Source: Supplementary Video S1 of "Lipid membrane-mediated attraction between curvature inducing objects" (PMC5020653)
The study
The authors attach micrometre-sized colloidal particles to synthetic Giant Unilamellar Vesicles (GUVs), as a cell-free model of membrane-deforming proteins, and use confocal microscopy to study membrane shape and how the particles behave relative to each other.

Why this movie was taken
It introduces the model system and the 3D particle tracking. There are no cells. The GUV (magenta, rhodamine-labelled lipid) is mainly DOPC with a biotin-bearing lipid; the polystyrene particles (green, BODIPY dye, about 1 µm across) carry avidin, which binds biotin, and PEG. Solutions are density-matched to the particles. Left: 3D rendering. Right: maximum intensity projections (centre xy, bottom xz, right yz) with yellow circles and numbers for tracked particles; “-1” marks the vesicle centre. The z axes look compressed because voxels are larger in z. The printed clock runs from 69.81 to 184.65 s, about 0.68 s per index. Scale bar 8 µm (xy). The text used here does not say whether this vesicle is tense or floppy, or give the particles' wrapping state.

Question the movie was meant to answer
Where are the particles relative to the vesicle, and how do their positions change over time, relative to the vesicle and to each other?

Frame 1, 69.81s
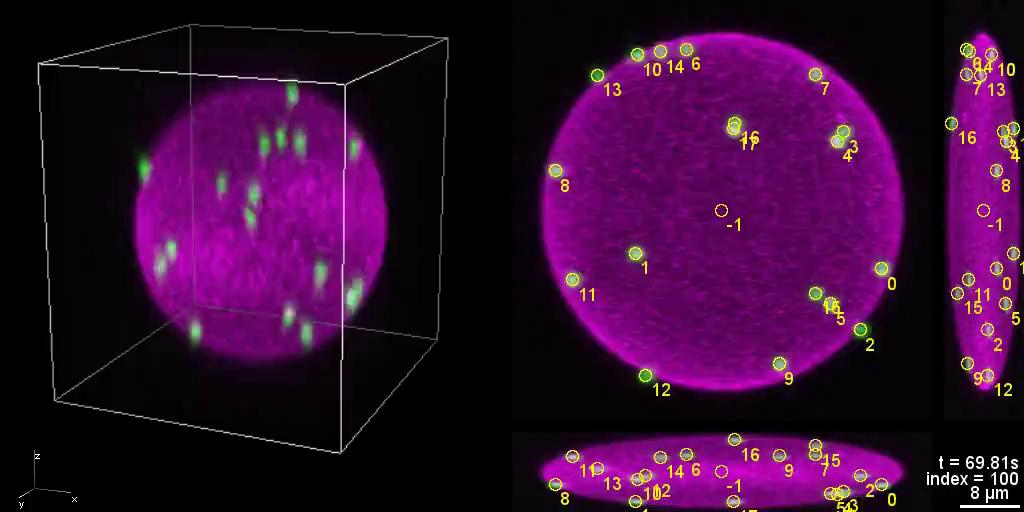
This cell-free model of membrane-deforming proteins is a single fluid lipid bilayer, mostly DOPC, closed into a giant vesicle and carrying avidin-coated beads. Avidin on each bead grips biotin lipids almost irreversibly, but because those lipids flow within the bilayer, an attached bead should be able to wander over the surface. PEG should discourage direct bead-to-bead sticking, and density matching minimises settling. In general, adhesion favours membrane wrapping around a bead while bending and tension oppose it, and theory predicts that neighbouring deformations can make particles interact. Tracking in 3D will show whether beads stay attached, and whether they roam independently or influence one another.

At this moment the vesicle is large, about 48 µm across by the printed bar, with a smooth, round contour. Against that bar a 1 µm bead looks about 1.7 µm wide, so lengths read from it may be too large. Eighteen tracked beads (0–17) are spread around the vesicle and, across the three projections, lie on its shell, none clearly free in the lumen or medium. Beads 16 and 17 overlap in xy but sit on opposite faces, as do 15 and 5. Beads 3 and 4 are the closest neighbours, about 2 µm apart in 3D; 6 and 14 are about 4 µm apart. One frame cannot say whether 3 and 4 are bound together. Nor can it show wrapping: the lipid signal over some beads may come from membrane superimposed by projection.

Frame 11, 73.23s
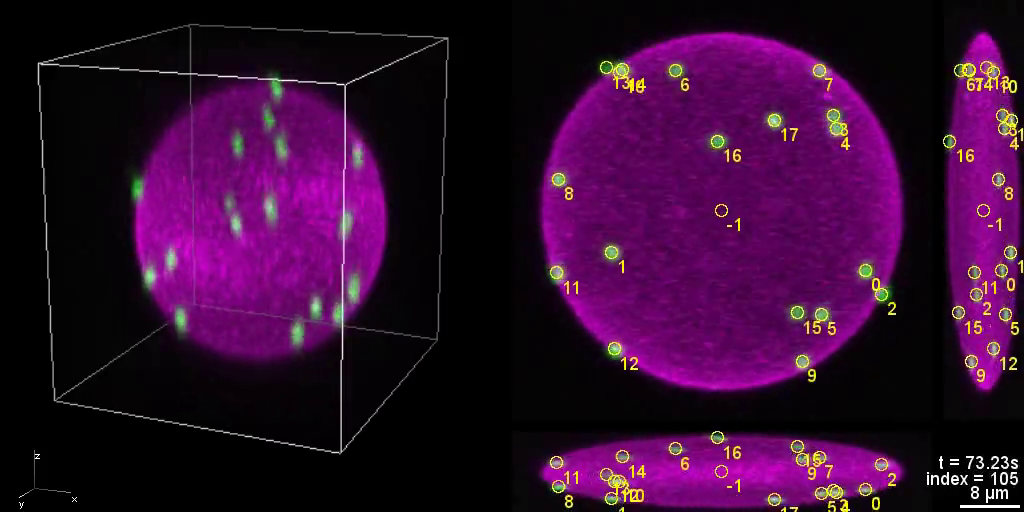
Thermal motion is now carrying the beads across the vesicle while adhesion holds them to it. The projections keep all 18 on the shell, with none escaping into the medium or lumen. Several, including 2, 12, 14 and 17, travel roughly 6–9 µm over the surface in 3.4 s by the printed bar. A 1 µm bead diffusing in water should cover about 2.5 µm, so either the bar overstates lengths, as the beads' apparent width suggests, or some flow helps. In either case the fluid bilayer lets the lipid anchors flow with their beads. Whole-vesicle rotation cannot explain it: 9 and 12 separate in opposite directions along the lower edge, and 17 parts from 16 on the opposite face.

Beads 3 and 4 behave differently: their midpoint ends about 2 µm away, and they turn while staying close (about 1.4–1.8 µm centre to centre in xy, about 2 µm along the curved surface). This hints at a coupled pair, whether through membrane deformation or direct contact, but is too brief to prove binding. Other apparent meetings, 0 with 2 and 14 with 10, are well separated in z. The round outline is unchanged, and wrapping remains undetermined.

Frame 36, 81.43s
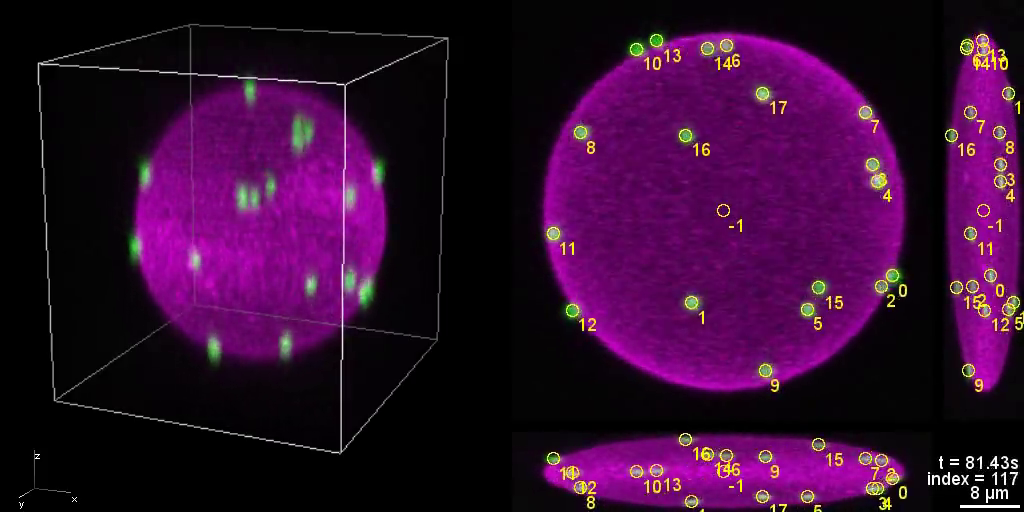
Adhesion still holds all 18 beads to the round vesicle while they keep diffusing, with a weak shared drift on top. Most beads near the equator (6–8, 11–14 and the pair 3/4 among them) shift clockwise, by roughly 13–30° in the larger cases, more agreement than independent wandering should usually give. But 0 and 2 barely advance around the rim and 15–17, on the faces, move against the sweep, so rigid rotation still fails; a gentle flow is possible. Bead 1 goes about 12 µm the other way across its face, a long excursion that a random walk could still produce at the rate these beads move.

Beads 3 and 4 travel about 9 µm together, turning as they go. Their xy spacing varies between about 1.0 and 2.4 µm, but much of that is foreshortening on the steep side of the vesicle: allowing for its curvature, the spacing stays near 1.9–2.5 µm. Independent beads would probably have drifted apart, so some bond is likely, and a nearly fixed spacing suits a link or contact as well as an attraction. Beads 6 and 14 have closed to roughly 3 µm in 3D, while 0 and 2 remain far apart in z.

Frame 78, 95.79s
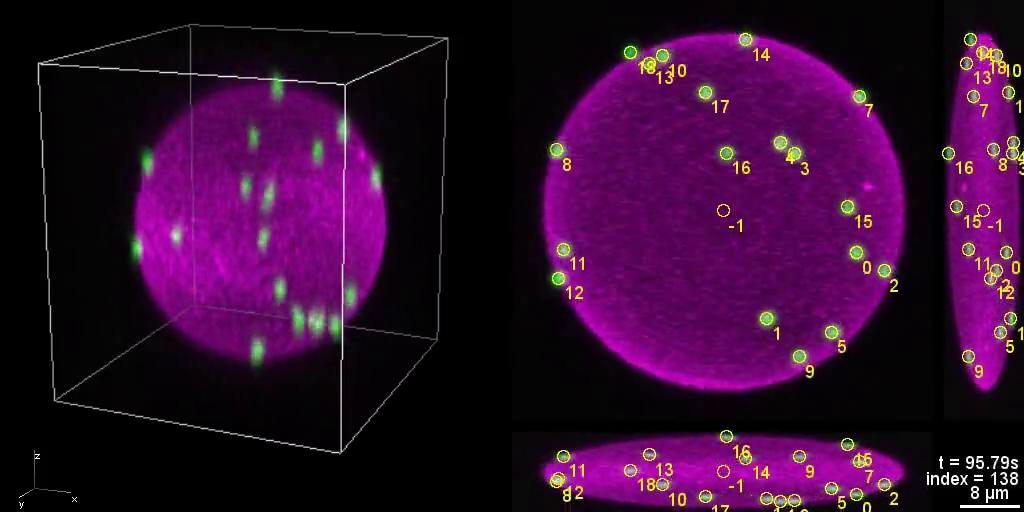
Beads 3 and 4 behave increasingly like a bound pair: they leave the equatorial region and cross onto one face of the vesicle together, roughly 15 µm in 14 s, at similar z throughout. Their xy spacing varies between about 1.4 and 2.4 µm, but corrected for the curved surface it stays near 2.0–2.5 µm. That is wider than one bead by the printed bar, yet so nearly constant that a hidden link explains it as well as an attraction through the bilayer. Their repeated change of order could be turning or swapped track labels.

By contrast, 6 and 14, about 2–3 µm apart near 86 s, drift apart by about 91 s, so closeness alone does not bind beads. Beads 6, 10 and 13 then crowd in projection. Near 91 s the labels shift: the bead that was 6, on one face, takes over label 13, and one of two beads on the outline (10 and 13 until then) becomes 18. Eighteen beads remain, all on the shell. Those two outline beads protrude outward with no visible lipid coat on their outer side, suggesting that they are stuck on rather than wrapped.

The clockwise sweep I described did not last: 7, 8 and 11 shift back while 12 and 14 advance, so independent diffusion now dominates. Wrapping of 3 and 4, which lie against a face, remains unresolved.

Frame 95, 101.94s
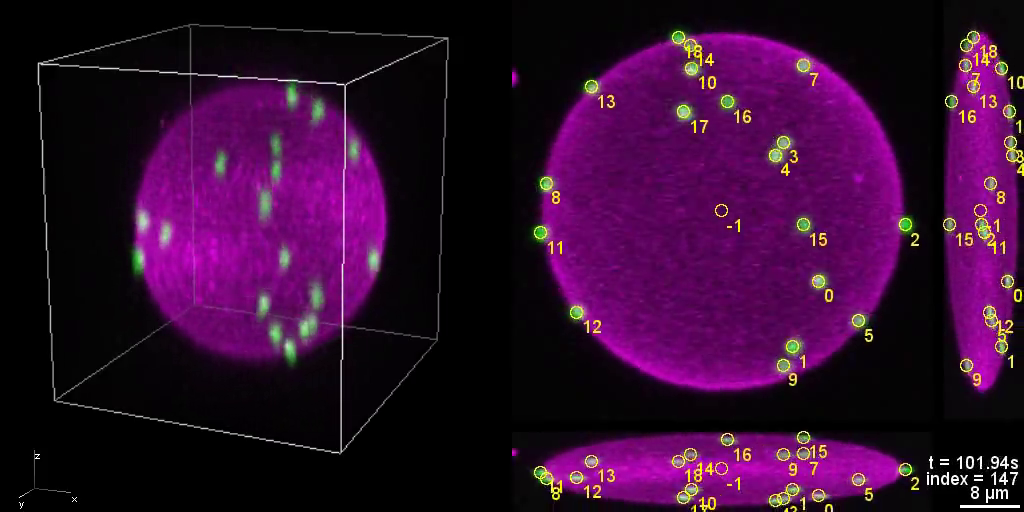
Adhesion still holds all 18 beads on the smooth, round shell, and 3 and 4 stay paired although their travel has nearly stopped. They linger on one face within about 2 µm of where they were, about 1.8–2.4 µm apart in xy, and change orientation repeatedly, again allowing for label swaps. Independent beads would probably have separated by several micrometres in 6 s, so a real bond gains support, whether an attraction through membrane deformation or a link.

Other meetings are mostly projection: 16 passes across 3/4 in xy but on the opposite face, and 1 and 9 remain far apart in z. Beads 18 and 14 converge from opposite directions to roughly 5 µm in 3D, too recently to call a pair.

Near the equator, seven beads (2, 5, 7, 8, 12, 13, 14) advance counterclockwise by about 10–20°, while 9, 11 and 18 go the other way. This reverses the earlier sweep, as expected if any shared drift is weak and the motion is mostly independent diffusion rather than steady rotation. Wrapping of 3 and 4 stays undetermined.

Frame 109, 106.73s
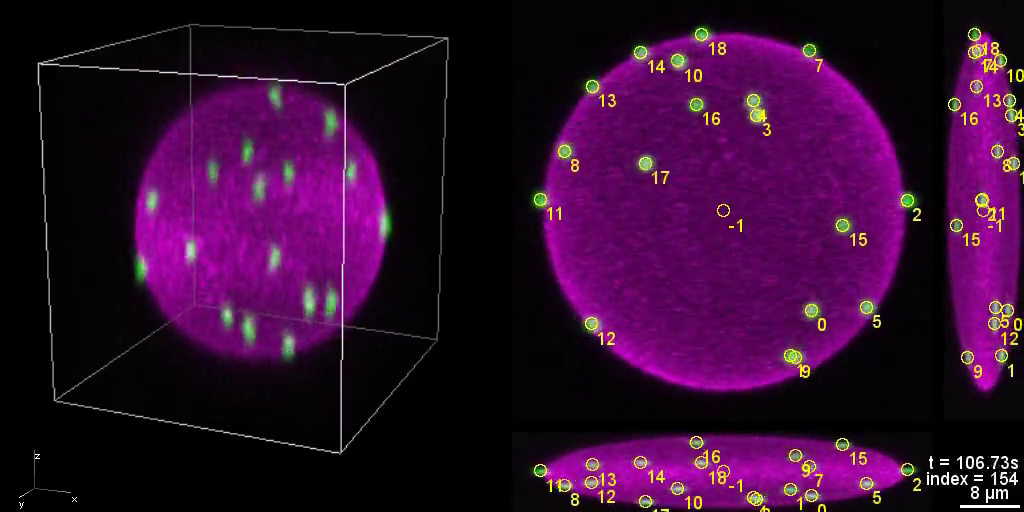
Beads 3 and 4 still behave as a bound pair, turning about each other before travelling together. Over the first 2–3 s their axis swings clockwise by more than 100° in successive steps while the pair hardly moves. It then shifts together by roughly 7 µm across its face, keeping about 2.0–2.3 µm in xy between centres. Such progressive turning makes real rotation a better explanation than the label swaps I allowed for. The spacing exceeds a 1 µm bead, so bilayer-mediated attraction remains plausible, though this near-constant distance alone would also fit an unseen link.

Beads 14 and 18 do the opposite: after staying close for about 2 s, they part to about 9 µm in xy, even if their labels swapped. Beads 1 and 9 overlap in xy but are on opposite sides in z.

Near the equator, 8 and 11 advance clockwise while 2, 5 and 12 go counterclockwise, so the last shared drift has broken up. All 18 beads stay on the round shell; wrapping remains undetermined.

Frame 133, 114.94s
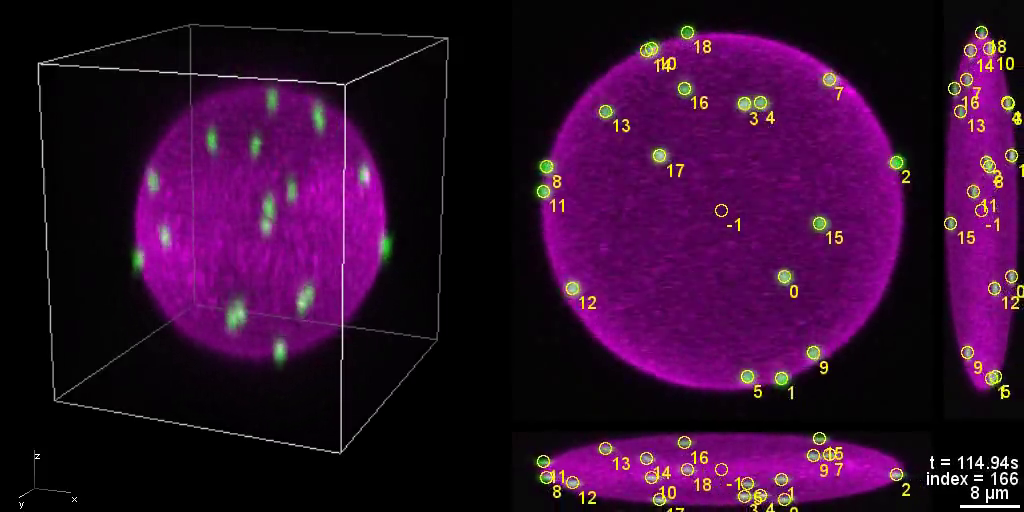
Beads 3 and 4 stay bound without being carried anywhere: the pair makes excursions of a few micrometres but ends within about 1 µm of its starting point. Its centres stay roughly 1.7–2.4 µm apart in xy while its axis swings about 100° clockwise, 150° back, then about 150° clockwise again with reversals. This looks like random rotational jostling rather than sustained spinning, and still suits either a soft attraction or an unseen link.

Bead 5 sweeps clockwise about 19 µm around the vesicle in 8 s, an extreme excursion for a random walk. It crosses 9 only in projection, well apart in z, but comes within about 2–2.5 µm of 1 at similar z from 112.9 to 114.2 s, nearly as close as 3 and 4. By 114.9 s they are 5 µm apart, so this encounter did not bind them. If their labels swapped there, bead 5's journey shrinks to about 15 µm, so the long sweep alone does not prove that flow carried it.

Pairs 8/11 and 10/14 only look close; z separates them. Counterclockwise motion of 2 and 9 argues against rigid rotation. All 18 beads remain attached to the round vesicle.

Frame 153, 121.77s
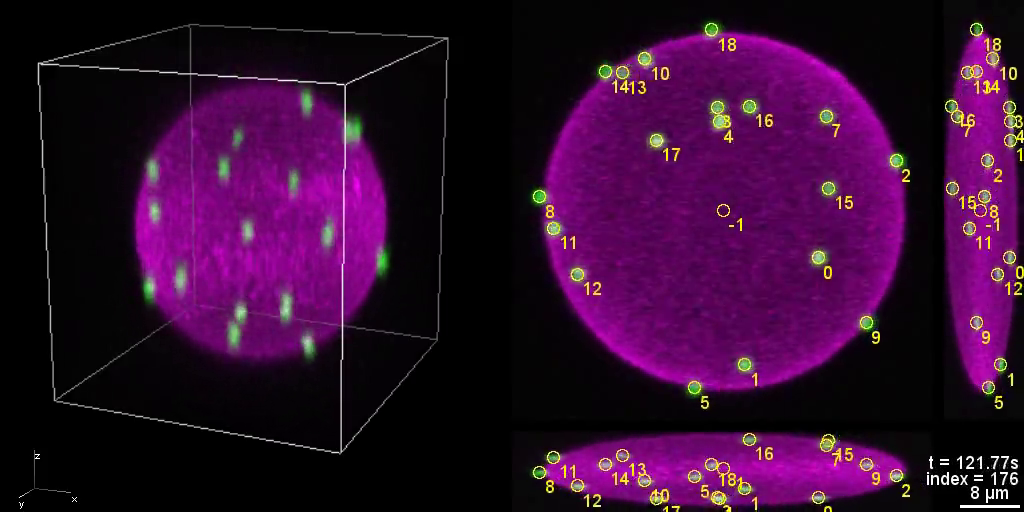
Beads 3 and 4 remain bound while their pair wanders. It drifts roughly 4 µm across its face by 118.4 s, jumps about 3 µm back, then resumes, ending about 5 µm from its start. The centres stay about 1.9–2.3 µm apart in xy, while the axis turns nearly 90° clockwise overall with reversals. That fits random jostling of a pair held at a preferred spacing, but still cannot distinguish attraction through the membrane from an unseen link.

Unpaired beads keep meeting and separating. Bead 16 crosses 3/4 only in projection, on the opposite face, and neither visibly affects the other. Beads 10, 13 and 14 crowd in xy near 120.4 s but differ in z. Beads 1 and 5, about 5 µm apart at first, separate further.

Bead 9 moves counterclockwise about 8 µm as 5 goes clockwise about 7 µm, so no rigid rotation explains the motion. All 18 beads stay on the round vesicle; wrapping remains undetermined.

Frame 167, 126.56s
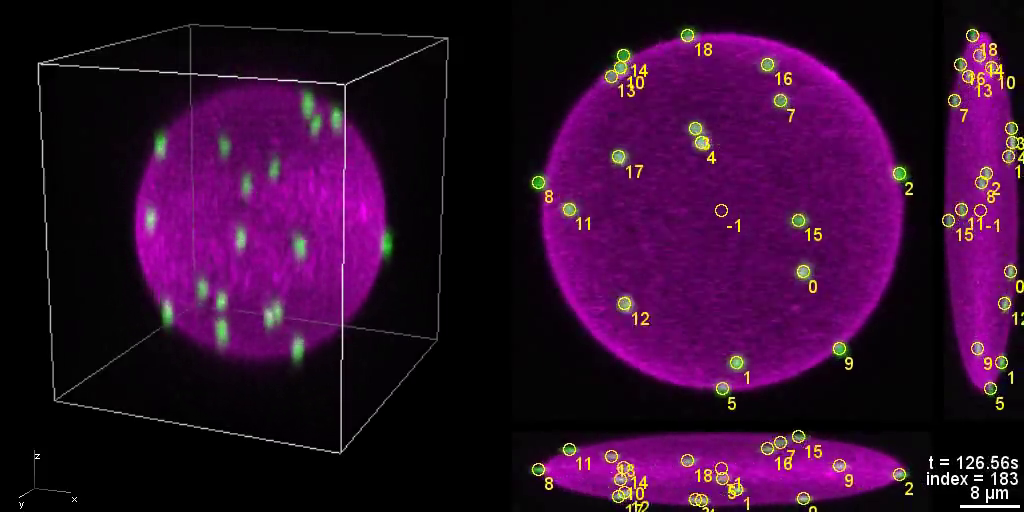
Beads 3 and 4 remain a bound pair that wanders as a unit while its orientation fluctuates. The pair first shifts about 3 µm one way, then returns and continues, ending roughly 4 µm from its start. Its axis swings about 85–110° clockwise by 124.5 s, then swings most of the way back. Throughout, the centres stay about 1.9–2.3 µm apart in xy, as before, so the pair turns and travels freely while its separation hardly changes. A steady spacing during such reorientation fits a link or contact well, but a membrane-mediated attraction with a preferred distance is not excluded.

Bead 16 again crosses the pair only in projection, on the opposite face, then approaches 7 to about 6 µm at similar z, too far to call an interaction. Beads 10, 13 and 14 crowd in xy but differ in z.

Beads 5 and 9 both reverse, 5 now counterclockwise and 9 clockwise, as expected of fluctuating motion rather than steady transport. All 18 beads stay on the round vesicle; wrapping remains undetermined.

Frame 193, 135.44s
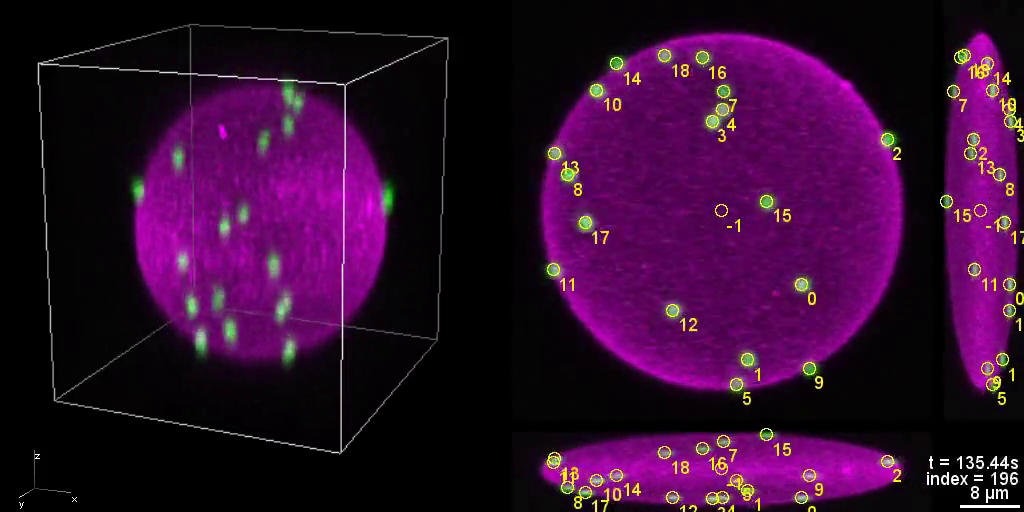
Beads 3 and 4 keep their bond as the pair tumbles in place, then drifts. Their axis swings about 65° counterclockwise in the first 1.4 s with little translation, reaches roughly 130–140° by 132 s, then partly returns; the pair ends about 3.5 µm away. Its centres stay about 2.0–2.4 µm apart in xy, so the separation is again held while orientation is free. Membrane-mediated attraction and an unseen link both remain possible.

Bead 7 makes an apparent triplet with them at the end, but on the opposite face. Beads 8 and 13 also meet only in projection. Beads 10 and 14 come to about 3 µm in 3D near 133.4 s, and 16 and 18 to about 5.5 µm at the end, without evident binding.

Many beads, including 2, 10–13, 16 and 17, share a 10–30° counterclockwise sweep on both faces, so a collective drift may add to diffusion here. Yet 9 goes clockwise, so it is not rigid rotation. All 18 beads stay attached to the round vesicle.

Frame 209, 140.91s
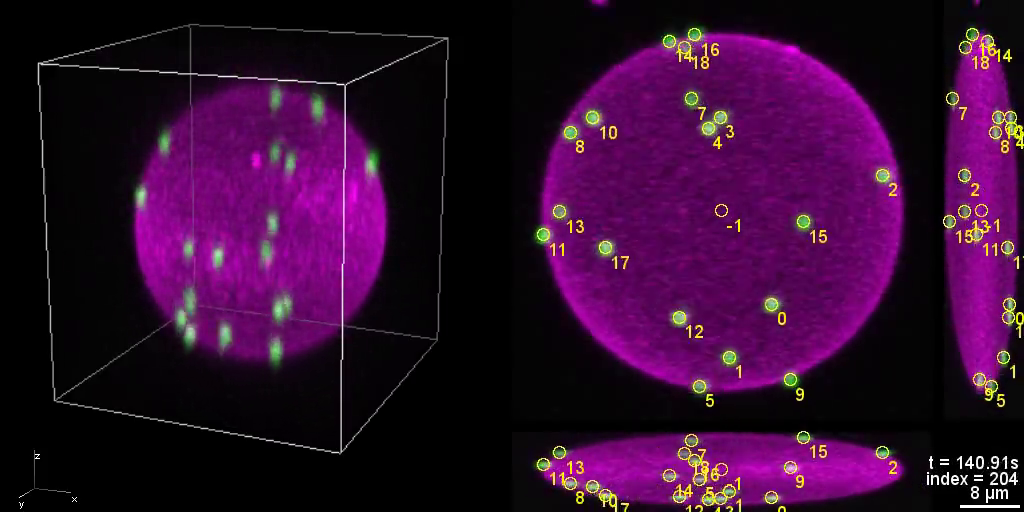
Beads 3 and 4 remain bound while their pair turns through roughly half a circle. Bead 4 swings clockwise around 3 in successive steps, about 215° by 139.5 s, then falls back about 30°. The pair's midpoint stays within about 2 µm of where it started, and the centres remain about 1.9–2.4 µm apart in xy. A simple label swap cannot explain such stepwise turning; random rotational diffusion probably does. It still does not separate membrane-mediated attraction from an unseen link. Bead 7 crosses them on the opposite face, without visible effect.

Beads 10 and 14 come within roughly 3–4 µm in 3D near 136.1 s, then part to over 15 µm without binding. Beads 16 and 18 linger about 3–5 µm apart, and 8 approaches 10 to about 4 µm, but neither yet qualifies as a pair.

The counterclockwise sweep breaks up: many beads, including 0, 2, 5 and 15, now go clockwise while 10, 13 and 17 do not. All 18 stay attached to the round vesicle.

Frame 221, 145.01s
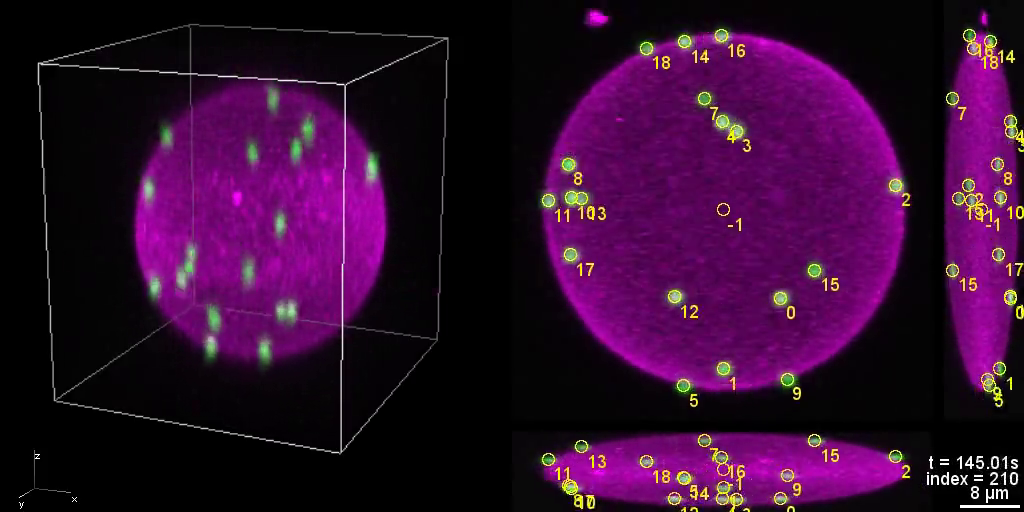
Beads 3 and 4 are still bound, and the other candidate pairs now look transient. The 3/4 axis snaps about 65° clockwise in the first 0.7 s, swings most of the way back, then turns again to end nearly 80° clockwise. The pair wanders only a few micrometres, with centres about 2.2–2.5 µm apart in xy. That reversing rotation fits thermal jostling of a held pair, whether by membrane attraction or an unseen link.

Beads 16 and 18 part in opposite directions to about 11 µm, so their lingering was not lasting binding. Beads 8 and 10 stay neighbours on similar z, approaching to roughly 2.5–3 µm at 144.3 s, but spread to nearly 5 µm by the next time point. Shared flow or weak attraction could explain this; they lack 3/4's steady spacing.

Beads 10 and 13 overlap only in projection, on opposite faces. While 8 and 10 go counterclockwise, nearby 11 goes clockwise, and 9 advances about 4 µm and returns, again ruling out rigid rotation. All 18 beads remain on the round shell; wrapping stays undetermined.

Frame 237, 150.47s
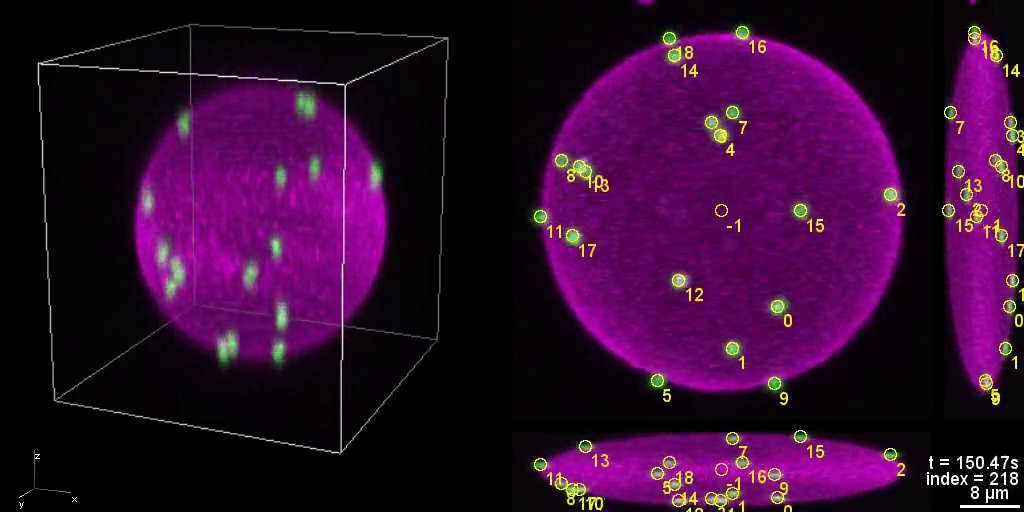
Beads 3 and 4 remain bound while their pair tumbles nearly in place, its midpoint staying within about 2–3 µm of the start. The axis turns about 40–50° counterclockwise in the first 1.4 s and wavers, then jumps nearly 90° between 148.42 and 149.11 s. That step is large enough that a label swap would reverse its apparent direction. Centres stay about 2.0–2.4 µm apart in xy, so translation and rotation are free while spacing is constrained, whether by membrane-mediated attraction or an unseen link. Bead 7 passes beside them on the opposite face.

Beads 8 and 10 become the most persistent of the other neighbours: starting about 5 µm apart in 3D, they stay within roughly 2.5–3.7 µm from 145.7 to 149.8 s, then open to 5 µm again. Unlike 3/4 they keep no steady spacing. Bead 17 comes within about 3 µm of 10 at 147.1 s, then leaves to over 9 µm; 16 and 18 approach to about 6 µm, then separate. These remain encounters without evident binding, while 10/13 and 14/18 overlap only in projection.

Bead 15 travels about 8 µm counterclockwise while 2 shifts slightly clockwise, so again not rigid rotation. All 18 beads stay on the round shell.

